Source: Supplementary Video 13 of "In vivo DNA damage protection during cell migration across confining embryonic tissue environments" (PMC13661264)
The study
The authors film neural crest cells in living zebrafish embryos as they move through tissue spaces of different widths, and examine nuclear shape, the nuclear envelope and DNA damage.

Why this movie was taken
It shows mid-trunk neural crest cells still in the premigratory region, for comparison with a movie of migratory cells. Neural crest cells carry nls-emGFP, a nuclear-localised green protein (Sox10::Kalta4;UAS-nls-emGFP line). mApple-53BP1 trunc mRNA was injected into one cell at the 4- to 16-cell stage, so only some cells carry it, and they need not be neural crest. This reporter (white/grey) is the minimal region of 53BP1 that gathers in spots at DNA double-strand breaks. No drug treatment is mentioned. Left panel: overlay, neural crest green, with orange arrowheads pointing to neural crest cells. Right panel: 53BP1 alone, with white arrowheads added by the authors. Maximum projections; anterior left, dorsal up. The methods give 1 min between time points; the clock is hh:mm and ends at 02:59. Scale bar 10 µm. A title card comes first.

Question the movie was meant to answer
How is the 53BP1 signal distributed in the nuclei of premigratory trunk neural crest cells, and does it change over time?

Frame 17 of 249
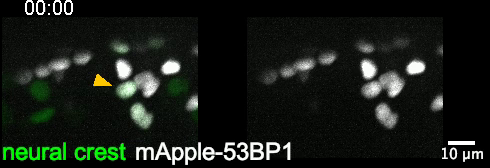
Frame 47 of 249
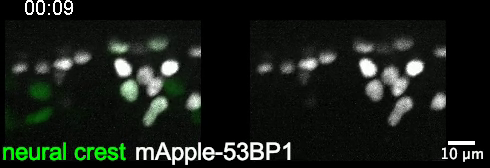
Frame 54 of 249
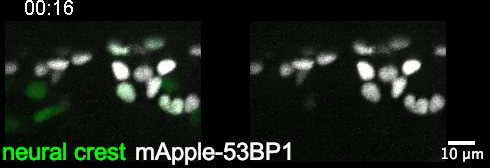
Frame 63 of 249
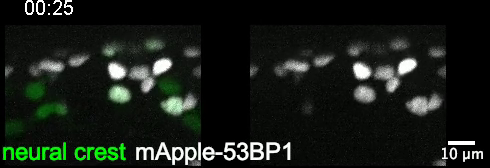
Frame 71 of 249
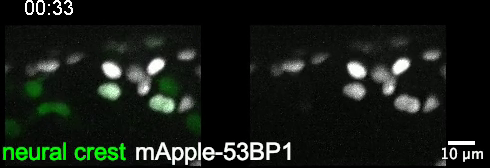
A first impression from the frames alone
Extreme, repeated and reversible nuclear deformation before migration, without a distinct 53BP1 focus. In the frames, this nucleus folds into a V, stretches to a dumbbell, passes through a two-lobed necked state at about 16 min, recovers a smooth oval by 82 to 85 min and becomes a 13 to 14 µm rod at about 171 min, with no distinct focus and with nls-emGFP retained. The amplitude is surprising for a supposedly less confined baseline population. It suggests that a soft nucleus can tolerate large shape change, or that damage depends on compression, duration or envelope rupture rather than on bending itself.

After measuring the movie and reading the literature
One crest nucleus deforms strongly before migrating
In one fish embryo, the nucleus of one cell filmed as not yet migrating was twice stretched to between two and a half and three times its width, and rounded up fully after the first stretch, with no strong bright spot of the DNA-break reporter; this fits the paper's main message but is stronger than the 'subtle' shape changes it describes for such cells.

Tests that could not be run come first: the paper's own plots could not be opened, the movie has no 3D data or tissue boundary, and no other premigratory movie that I opened repeats the finding.

Trunk neural crest cells wait above the neural tube before squeezing down beside the somites. The paper uses waiting cells as the mildly deformed comparison for migrating ones. In this film, 1 of 2 tracked double-positive crest nuclei is strongly deformed.

The shape change is real. After removing freeze frames, I tracked the nucleus through 180 time points. It begins as a V, becomes a dumbbell 12.4 µm long with a 3.5-3.7 µm waist at 8-9 min, has two lobes at 14-17 min, is a smooth oval at 80-85 min, and is a 13 µm rod at 171 min, partly relaxed when the film ends. Its aspect ratio reaches 2.6 and 3.0; the arrowhead nucleus never exceeds 1.96. One isolated body is visible until 15 min; from about 16 to 63 min a neighbour touches it, and some apparent folding there is segmentation error.

No strong 53BP1 spot appears in 0 of 149 clean frames, using a threshold that detects the authors' marked spot in the other, rounder nucleus 16 times. Added spots at half the nuclear mean were found in only 52 of 152 trials, so weak spots could be missed. Nuclear GFP and 53BP1 medians dip at both stretches. At the dumbbell the summed signals hold and the surroundings do not brighten, so there is no gross leak; the rod is less clean, and a 5% leak would be invisible.

Repetition is poor. The brightest nucleus in premigratory Video 8 is only kidney-shaped (lowest circularity 0.77), and dorsal nuclei in Video 3 look rounded. One reporter-negative nucleus in the main movie folds into a C and recovers. Cells entering or inside the migratory path deform as much or more.

The likeliest explanation is a deformable nucleus bending as its cell moves among neighbours. Both stretches overlap bouts of about 1.3 µm/min, but the overall speed-aspect ratio correlation is not significant, and the oval nucleus also moves at about 0.8 µm/min. Cause, softness and stress are untested, as is the idea that damage depends on compression or rupture rather than bending.

The source paper already reports repeated, extreme deformation without more DNA damage. In the passages read it calls premigratory nuclei relatively circular and their deformations subtle. What remains is a small caution about that baseline from one clear nucleus. Counting strongly deformed nuclei among the paper's 45 premigratory mid-trunk tracks, with the somite boundary marked, would settle it.

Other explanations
1. The cell has already met a confining space, so 'premigratory' does not describe it (about 20%). For: it starts as the most ventral double-positive cell and is motile. Against: the authors class the field as premigratory, and it moves dorsally and anteriorly into the final rod. No boundary is drawn, so this cannot be settled here.
2. Overlap of two nuclei (about 5% for dumbbell and rod; higher for 16-63 min, when the white neighbour touches). Against: continuous change of one isolated body in frames 38-53 and uniform colour in the rod.
3. Tilting of a flat or bent nucleus in a maximum projection (about 30% as a contributor). For: projected area varies from about 34 to 48 µm². Against: a V, then a waist, then two lobes cannot come from tilting a simple ellipsoid. No 3D data to test it.
4. Mitosis or dying cell (<3%). Against: both reporters stay nuclear, while non-crest cells in the field lose nuclear 53BP1 and divide at about 139-171 min.
5. Reporter insensitive in this cell (about 10% for strong spots). Against: a strong spot appears in a neighbour of similar brightness. For: weak spots are often missed.

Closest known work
Nearest: PMC13661264 (source, opened): same cells, same reporters, and extreme repeated deformation without added DNA damage, argued for migratory cells. Left as new: one nucleus of this size of deformation in a film labelled premigratory.
PMC11894099 (opened, passages): Drosophila immune cells in vivo show frequent cycles of deformation, largely resist rupture and adapt their lamina; differs because DNA damage rises under confinement. It also suggests nuclei can deform without external confinement, through organelles.
PMC9376816 (abstract only): nuclei deform around slender obstacles without rupture. 
PMC11338266 (abstract only): nuclear deformation and forces in compliant channels, cancer cells.

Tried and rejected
First segmentation merged the touching neighbour and gave false low circularity; replaced by colour plus watershed, which still fails at about 54-63 min. First Video 8 thresholding merged nuclei and was replaced by a single-cell track. The Video 12 automatic track latched onto background, and the Video 12 values of a check are unreliable; only visual comparison is used. The speed-aspect ratio link did not pass a circular-shift test. The fall of left-panel green at both stretches was not taken as a leak, because that channel contains 53BP1 and the ring does not rise, but a small leak is not excluded. The left-edge green nucleus mask was affected by overlap and the image edge, so it is described by eye only.

